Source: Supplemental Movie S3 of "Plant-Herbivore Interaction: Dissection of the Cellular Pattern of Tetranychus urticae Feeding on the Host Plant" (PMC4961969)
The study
The authors use live recording, histology and microscopy to examine how the two-spotted spider mite, a plant-feeding mite with a thin retractable mouth stylet, feeds on bean and Arabidopsis leaves.

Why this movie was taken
It belongs to the recordings used to time feeding events. Adult female mites (London reference strain) were starved for 12 h, then ten were placed on a leaf disk 1.5 cm across, here bean (Phaseolus vulgaris, California Red Kidney), and filmed with a camera on a dissecting microscope. The authors count a feeding event from when a mite settles at a leaf spot until it raises its head away from the leaf. The stylet itself cannot be seen directly in such recordings. Single panel, ordinary colour view, no stain or fluorescent marker. Playback is accelerated 26 times; a clock, apparently minutes:seconds, is printed at upper left in the last frame but not in the first. No scale bar is seen in these frames.

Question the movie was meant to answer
What do the mites do on the leaf over time, and how long does each stay at one spot?

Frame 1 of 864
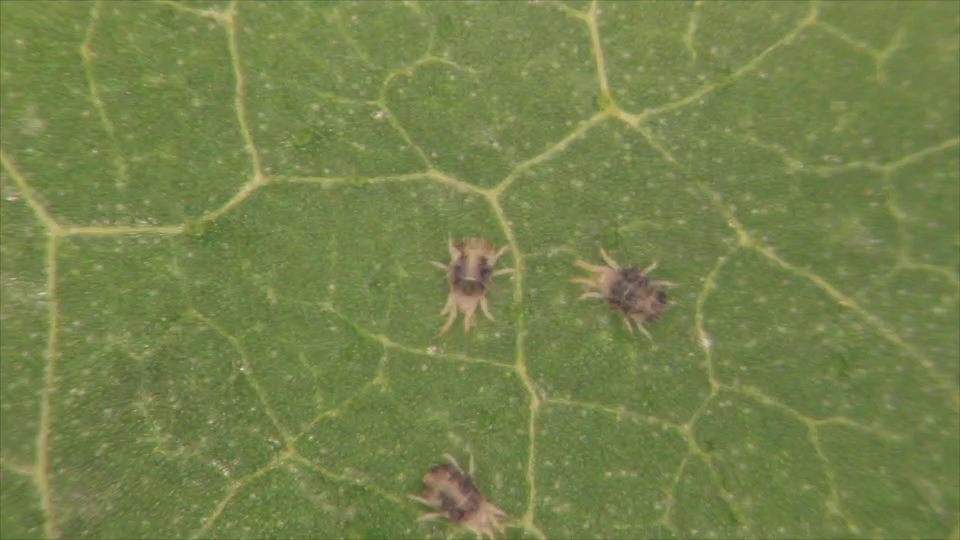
Two-spotted spider mites feed on leaf cells one at a time, and this recording pairs starved adult females with a bean leaf disk to time each feeding stop. A mite lowers its head and pushes a thin, retractable stylet into the leaf. Other work shows that the stylet slips between epidermal pavement cells or through a stomatal pore to reach a mesophyll cell, whose contents are sucked out, largely sparing the epidermis. The pharynx pumps this fluid into a midgut whose side pouches show through the translucent cuticle.

Three of the ten mites are in view, each with its body mainly over the green lamina between the pale branching veins, where photosynthetic mesophyll lies beneath the epidermis. Their paired dark patches are probably gut contents, so 12 h without food has not visibly emptied them. The paler front ends with orange-tipped forelegs show that the mites face different ways, and all stand apart on spread legs. They may be feeding, resting or walking: one frame cannot tell, and the stylet is hidden. Staying put with the head down would suggest feeding, and raising the head would end the event. The pale specks across the leaf cannot be assigned to feeding damage, since they could be stomata or hair bases.

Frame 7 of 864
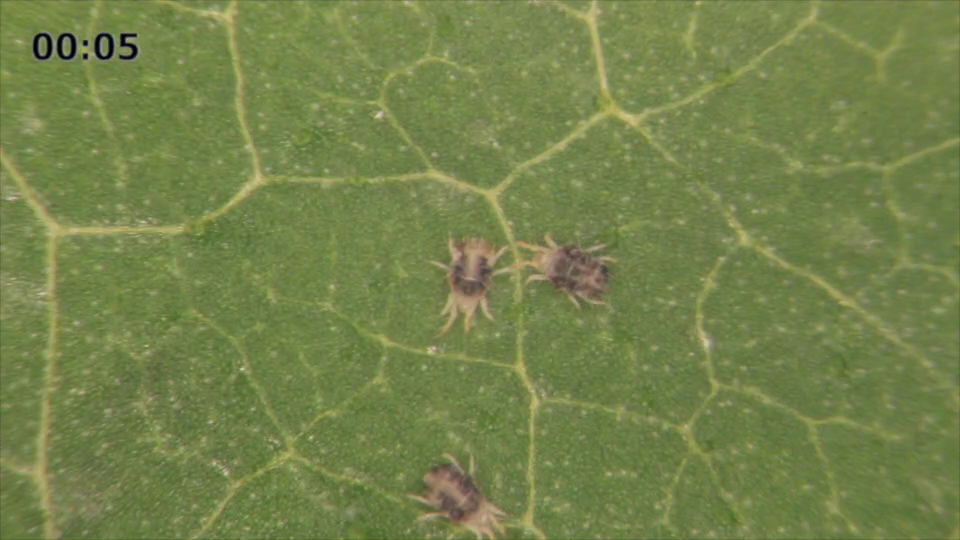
One mite is walking, so it is between feeding stops, while the other two hold their places. Over about five seconds by the printed clock, the walker swings its front end slightly, then heads for its nearest neighbour, covering roughly a body length and bringing its forelegs to the vein beside it. In spider mites, the front tarsi carry touch and chemical sensory hairs, so the outstretched forelegs are probably sampling the leaf and perhaps the neighbour. Their tips now reach or nearly reach that mite's legs, though contact cannot be confirmed from above.

The neighbour keeps its legs and body in place despite this approach. That fits a mite anchored by an inserted stylet, but a resting mite could look the same, and five seconds is too short to decide. The walker may be searching for a feeding site or drawn toward another mite; its path alone does not separate these.

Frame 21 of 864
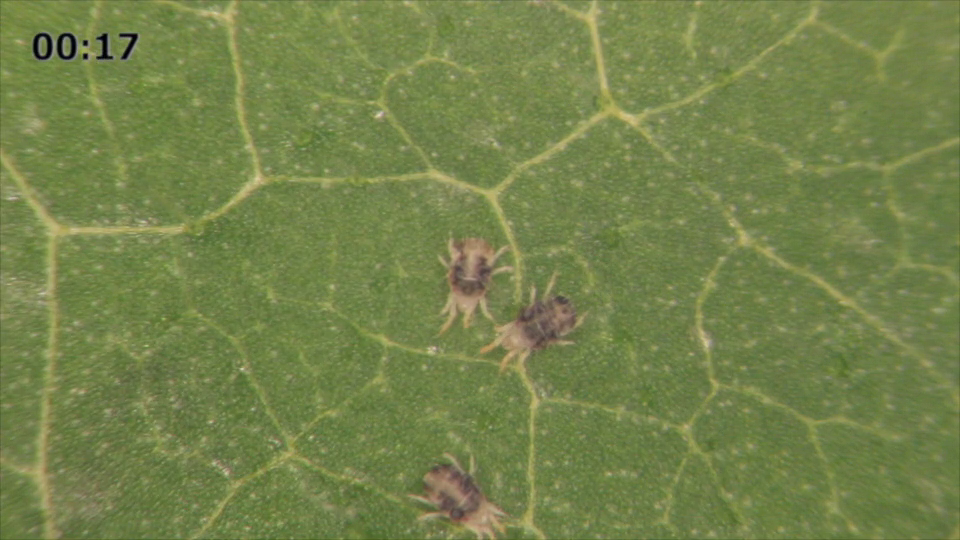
The walker turns aside from its neighbour and carries on along the vein, so the meeting looks like a brief check rather than a lasting association. For about seven seconds it hardly advances and pivots with its forelegs at the neighbour's legs. It then swings its front end away and starts past the neighbour's head end, reaching the area just before the vein junction by 15 s. Touch or scent picked up by the foreleg hairs probably prompted the turn, which weakens the idea that the other mite was its goal and fits a search for a place to feed.

In the last two seconds the walker slows almost to a stop with its forelegs spread across the vein. This could be a pause to sample the surface or the start of settling, and its head position does not show which.

The neighbour shifts its legs slightly but keeps its body in place, as does the third mite. Their 17 s of holding position still fits feeding or rest.

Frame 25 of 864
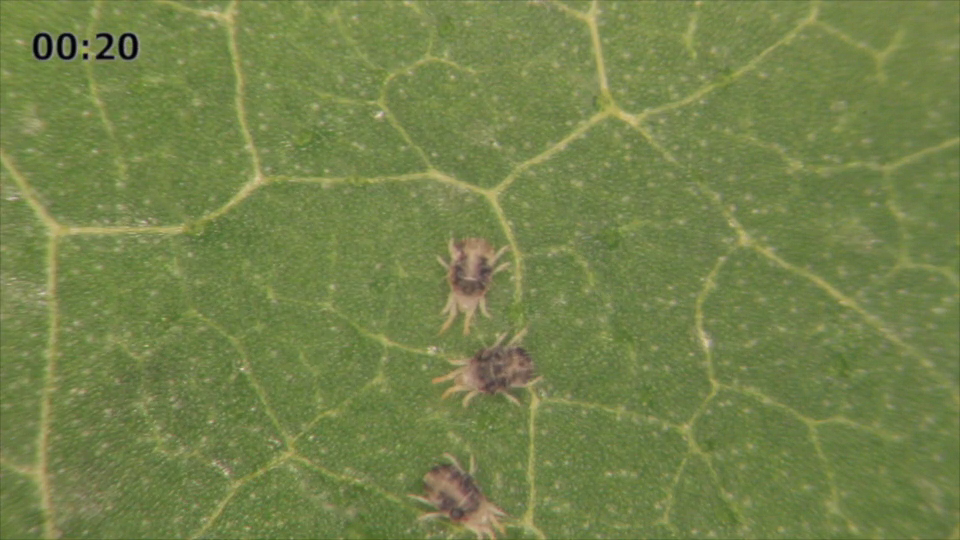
The walker resumes moving, so its stop at the vein was a brief pause and not the start of a feeding event. Over about three seconds it advances somewhat less than a body length, first keeping its heading and then pivoting so that it lies across the front of its neighbour's head. Its front end and forelegs have reached the lamina beyond the vein junction, while its hind body still lies by the vein. Lamina offers mesophyll beneath the epidermis, so this move fits a search for a feeding site, though the vein may simply have been in its way. It slows at the very end, too briefly to call settling.

The neighbour keeps its body in place as the walker passes close ahead, and so does the third mite. Twenty seconds without leaving makes feeding plausible, but rest remains possible.

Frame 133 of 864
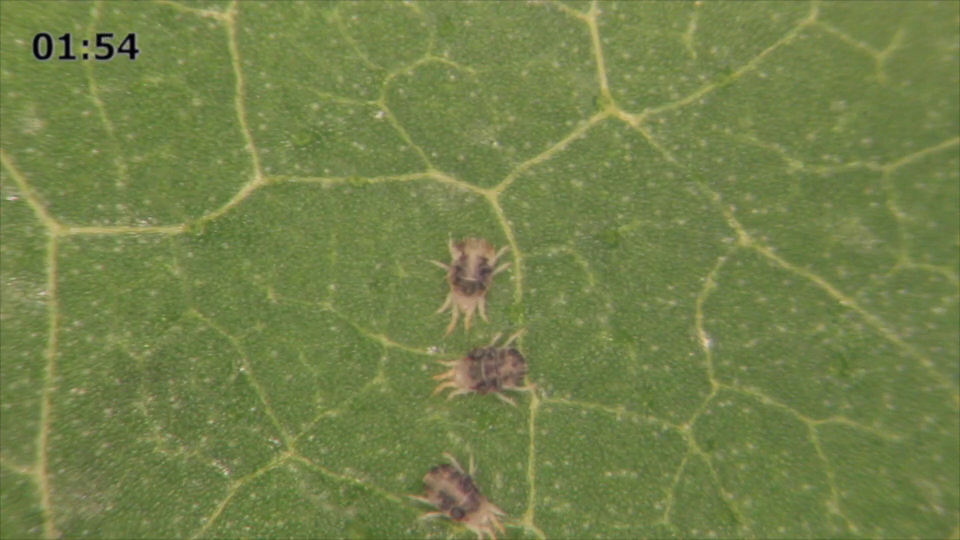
The walker has now settled, so its search has given way to a stay that could be a feeding event. It takes one last small step and turns a few degrees by about 0:24, then holds that spot and heading until 1:54, its front end within a small fraction of a body length and its forelegs planted on the lamina. The slowing at 20 s was therefore the start of settling. The authors' real-time clip of this same walk and stop, running from 0:10 to 0:40, is their example of a feeding event beginning. Its mouthparts lie over lamina, so the stylet is probably probing or draining mesophyll, although neither the stylet nor a clear lowering of the head can be seen from above.

The neighbour and third mite also hold their places, now for nearly two minutes. The neighbour's forelegs change position repeatedly while its body stays put, so it is active rather than motionless, as might be expected if inserted mouthparts anchor it while the legs brace or sense. Rest with leg movements would look similar. The gut patches do not visibly change, so they give no measure of intake over this interval.

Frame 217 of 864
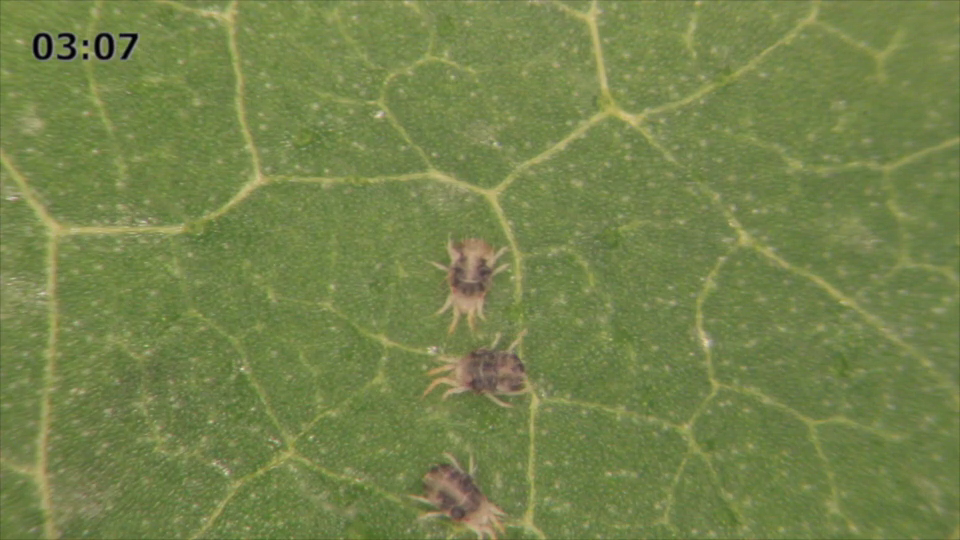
All three mites keep their places for another 73 seconds, so the walker's stay has now reached about two and three-quarter minutes and the other two have each stayed just over three. Such persistence in starved females makes feeding more likely than brief probing. If the stylet is in, each mite is probably injecting saliva into a mesophyll cell and pumping the liquefied contents up to the midgut. No whitening of the leaf appears by the mites, but the few cells drained in this time could be hidden beneath their heads.

The former walker changes most: its forelegs splay repeatedly, and at the very end, between 3:05 and 3:07, its body swings suddenly by roughly 10 degrees, hind end away from the neighbour, while its front end moves no more than about a tenth of a body length. It may be bracing to reposition the mouthparts or testing the leaf before moving on, but no clear head raise marks the end of an event. The neighbour makes only small foreleg adjustments, and the third mite does not visibly change.

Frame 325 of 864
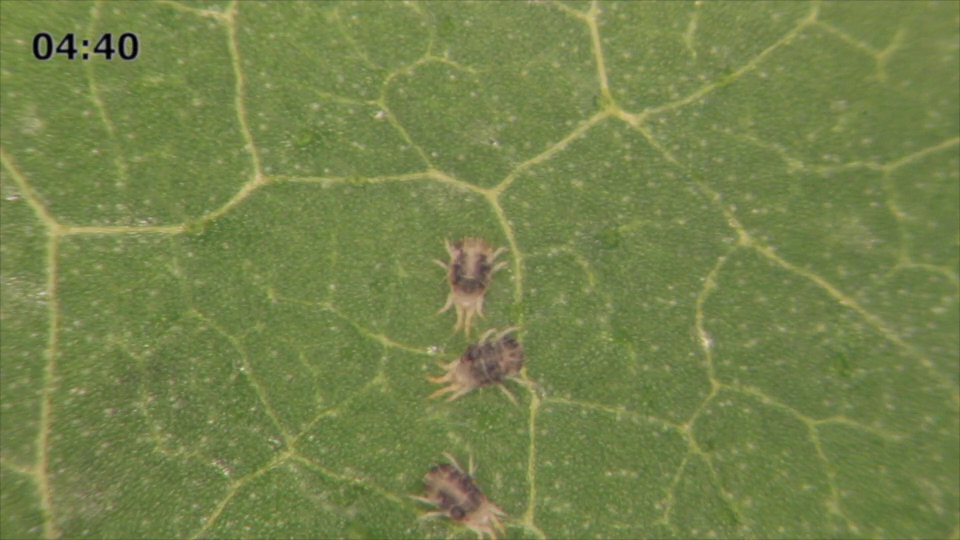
The former walker now turns its body around its head without leaving its spot, which is how a mite held at the mouthparts would move. Between 3:07 and 4:40 its hind body swings about 20 degrees toward the neighbour, while its front end stays within about a seventh of a body length. The turn comes in sudden steps: the largest, about 14 degrees, at 3:23 to 3:26, then a hold of nearly a minute, then quick swings at about 4:20 and 4:37 that each partly relax. The mite may be redirecting an inserted stylet toward another mesophyll cell, or merely shifting its footing. With no clear head raise, its stay of a little over four minutes still counts as one possible feeding event.

The neighbour stirs just before the first turn. Between about 3:10 and 3:28 it resets its forelegs several times and rocks forward and back by about a twentieth of a body length, so its long stay could in principle hold two stylet insertions. Afterwards its body is still, but its gut pattern begins to change: the dark patch behind its front end creeps backward and the pale cross-line at its edge fades. Muscles along the midgut are known to shift contents between its pouches (PMC6142783), so this is probably gut contents moving or filling, or the body swelling or tilting. The third mite does not visibly change.

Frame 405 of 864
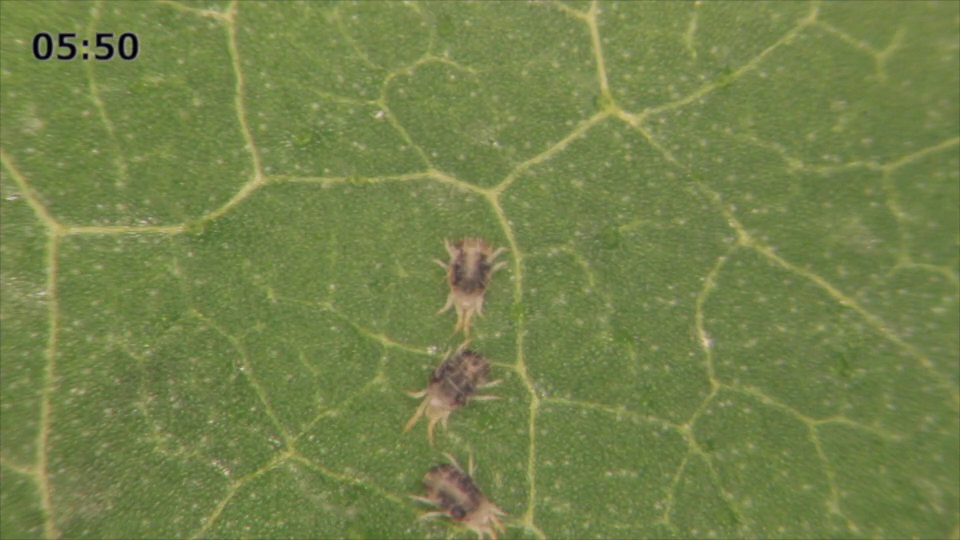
The former walker gives up its spot after a little over five minutes, so its possible feeding event has ended. It holds its place, easing back a few degrees, until about 5:21, then becomes restless: it resets its forelegs and its body turns back and forth. Between 5:34 and 5:40 it swings about 20 degrees back toward the neighbour and its front end leaves the old spot. By 5:50 it has turned the opposite way, toward the third mite, and moved its head roughly half a body length onto fresh lamina. A stylet left in the leaf should not allow this, so if it was inserted, the mite probably withdrew it by about 5:35; the head raise itself is not clear from above. The authors' real-time clip of this moment, 5:18 to 5:47, is their example of a feeding event ending.

It may have drained the cells within reach, or abandoned a poor site. Its body still covers the old spot, so any emptied mesophyll there stays hidden. It may be about to settle or still be walking.

The neighbour's body stays in place, but the pale cross-line between its gut patches fades from view as the dark area keeps creeping backward. That gradual change fits gut contents moving or filling, though it does not by itself show intake. The third mite does not visibly change, extending both stays to 5:50.

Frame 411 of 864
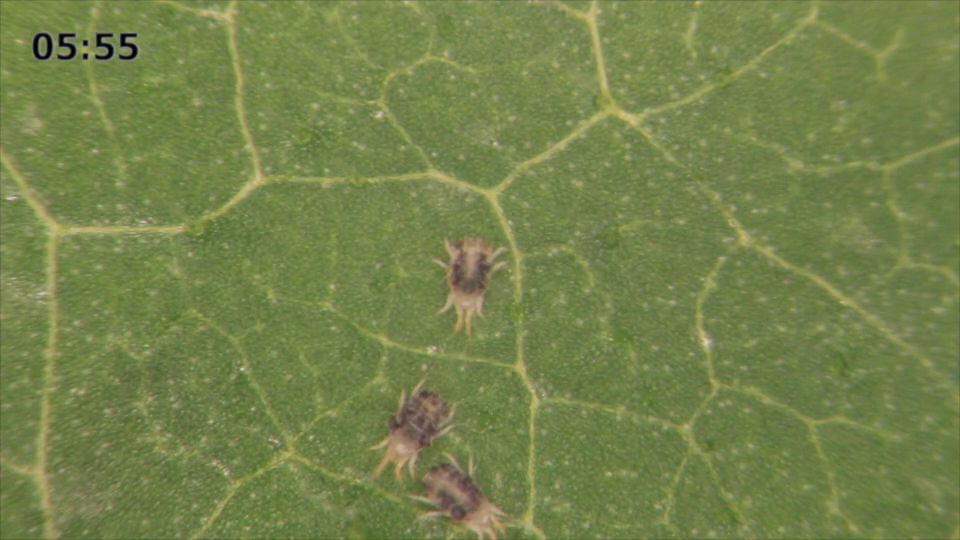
The former walker is walking again, so its move at 5:50 was the start of a departure and not a shift into an adjacent feeding position. It covers about three-quarters of a body length in five seconds at a fairly steady pace. It first turns more directly toward the third mite's hind end, then veers away as its forelegs come close to that mite's hind legs. This resembles its earlier meeting with the neighbour, so touch or scent may again be steering it, though contact cannot be confirmed.

Its body has now largely cleared the spot where it stayed for about five minutes, and the lamina there shows no obvious pale patch. Emptied mesophyll could still be hidden, because an intact epidermis covers it and a few drained cells may be too small to resolve here. The absence of an obvious mark therefore neither proves nor rules out feeding.

The neighbour and third mite hold their places, even with the walker so close to the latter, extending their stays to 5:55.

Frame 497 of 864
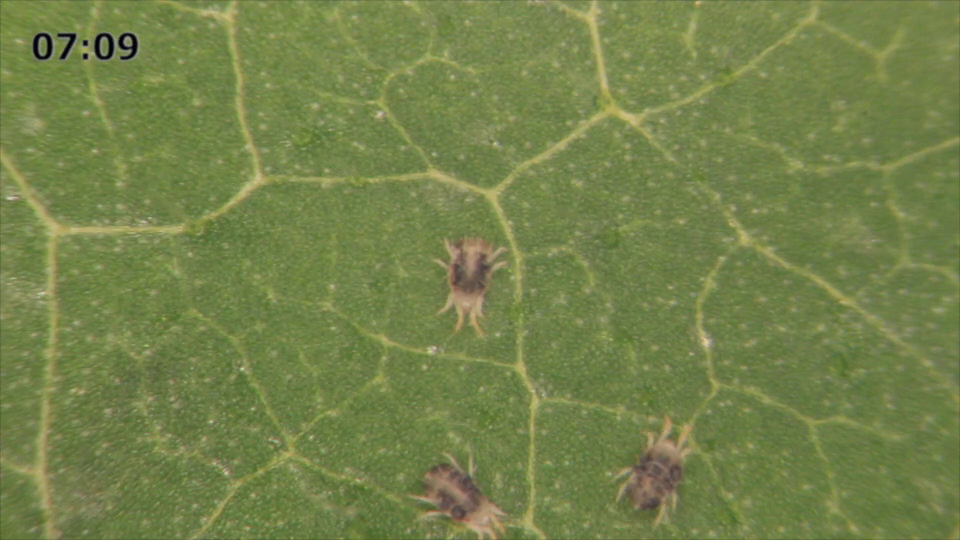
The walker keeps searching past the third mite and leaves the filmed area without visibly settling again. By 6:07 it lies almost flank to flank with the third mite, its front end at the edge of view; it then curves toward that mite's head side and is gone by about 6:12. The close encounter did not make it turn back or dislodge the third mite.

A mite enters on the third mite's other side at about 7:05, heading inward with its forelegs reaching toward a small vein. Its gut pattern closely matches the walker's and differs from the other two, so it is probably the same female after a loop around the third mite. If so, only about 53 seconds of her search are unseen, too little for another stay of minutes.

The lamina under the walker's old head position is now about 3% brighter than before she settled, while lamina away from the mites changed by less than 1%. This could be the first loss of chlorophyll from emptied mesophyll, but one small spot close to moving mites is weak evidence.

The neighbour's dark gut area finishes creeping backward, by about a tenth of its body length in all since 3:30, and it spreads its forelegs at the end. The third mite does not visibly change. Both stays now exceed seven minutes, which fits prolonged feeding, perhaps on several mesophyll cells from one spot, but still does not exclude rest.

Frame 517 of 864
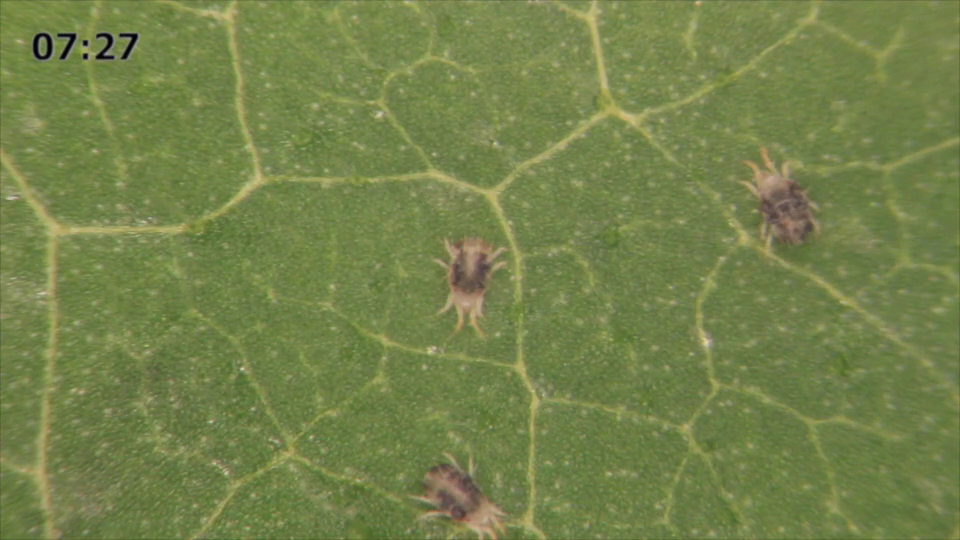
The mite that entered is searching rather than feeding, walking about four body lengths across the leaf in 18 seconds. It first advances to and along the small vein, slows to about a third of its pace between 7:18 and 7:22 with its forelegs at the thicker vein ahead, then speeds up and crosses. By 7:27 its hind end has just cleared that vein and it has turned by roughly 50 degrees over the lamina beyond. The foreleg hairs were probably sampling the vein's raised surface during this slow phase, much as the earlier walker paused at a vein. The crossing shows that even a thicker vein does not confine a mite to one patch of lamina.

It passes over lamina that should hold mesophyll without settling, so something besides tissue availability, perhaps surface cues or its feeding state, probably governs when it stops. Its dark gut patches do not reveal hunger.

The neighbour and third mite hold their places, extending their stays to almost seven and a half minutes.

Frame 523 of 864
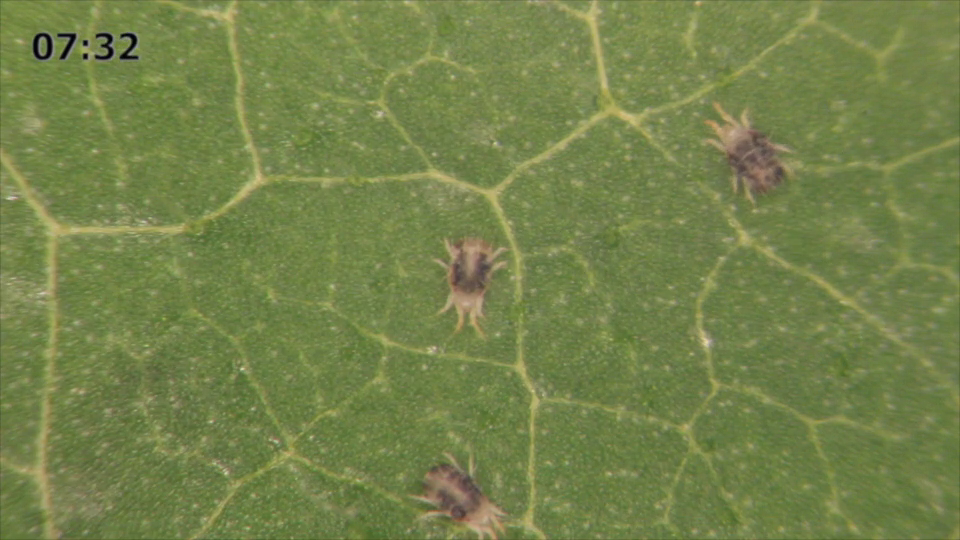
The mite that entered is slowing on the lamina beyond the thicker vein, so its search may be giving way to settling. It covers about four-fifths of a body length in five seconds, somewhat below its earlier average pace. It creeps until 7:28, makes most of its advance by 7:30, then moves more slowly while its front end and outstretched forelegs swing farther around. This slow turning probably lets the foreleg hairs sample the surface before the mouthparts come down, or it may simply be choosing a new heading.

Lamina with mesophyll now lies beneath its head, and its hind end is well clear of the vein, so a stylet could reach feeding cells here. A second or two of slow movement is not a feeding event, however, because earlier pauses ended in both walking and settling.

The neighbour and third mite do not visibly change, extending their stays to 7:32.

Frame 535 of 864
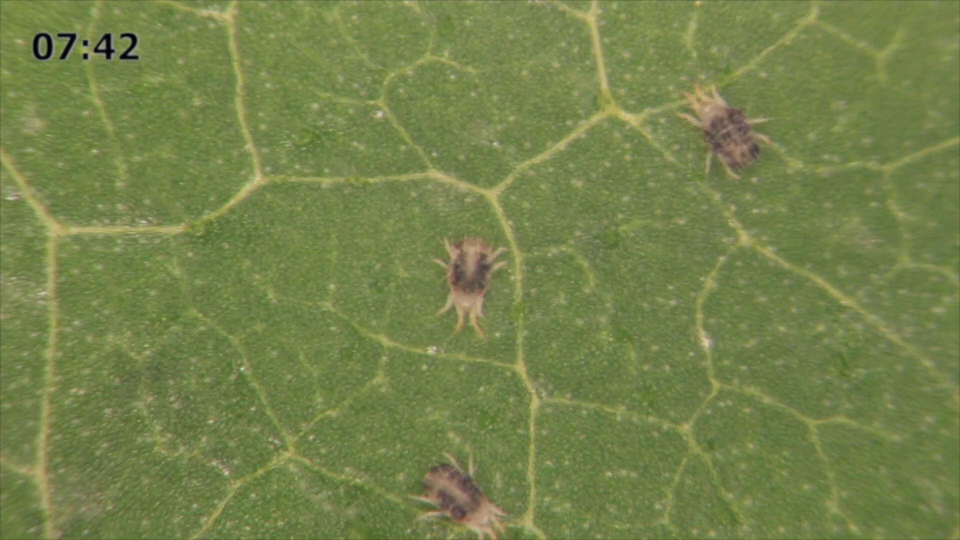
The mite that entered has almost stopped, so its search may now be becoming a stay. It creeps forward rather under half a body length, mostly by 7:36, then keeps its place and heading from about 7:37 to 7:42. The slowing at 7:32 had therefore not yet been settling.

Its foreleg tips have reached another vein while its head remains over the lamina just before it. As its body holds still, the forelegs shift and end drawn closer to the head, so the mite is probably touching and tasting the surface or adjusting its stance. The earlier walker settled with its forelegs planted ahead in a similar way, but it also paused at a vein and moved on. Five seconds cannot yet separate probing with the stylet from a sensory pause, and no lowering of the head can be made out.

The neighbour and third mite do not visibly change, extending their stays to 7:42.

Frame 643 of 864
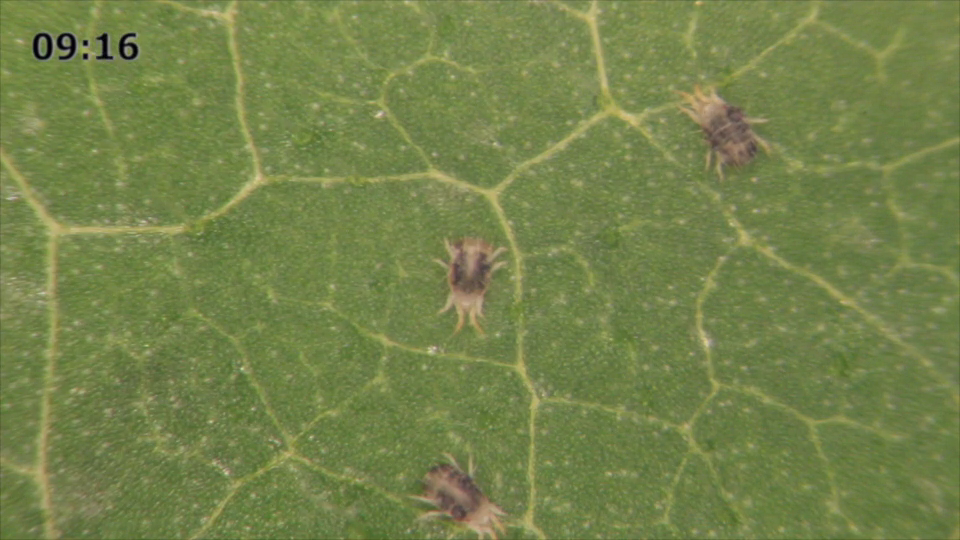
The mite that entered has now settled, so its near-stop at 7:42 was the start of a stay that could be a feeding event, not another sensory pause. By 7:58 it makes one last small adjustment: its forelegs spread toward the vein and its hind body swings slightly. It then holds its place until 9:16 with minor leg shifts, apart from a quick swing of its body by roughly 10 degrees at about 9:04 to 9:11 while its front end barely moves. The first walker pivoted around its head in the same way, as would be expected if the mouthparts were held in the leaf. Its head lies over lamina just short of the vein, so mesophyll should be within reach of the stylet.

The order of walking, slowing, a small shift in stance and then stillness matches the first walker's settling. It would suit a mite bracing its legs while the stylet probes and the pharynx pumps, though rest would look the same. About a minute and a half is still short, since spider mite feeding events are known to last from several minutes to over half an hour.

The neighbour and third mite do not visibly change, extending their stays to 9:16.

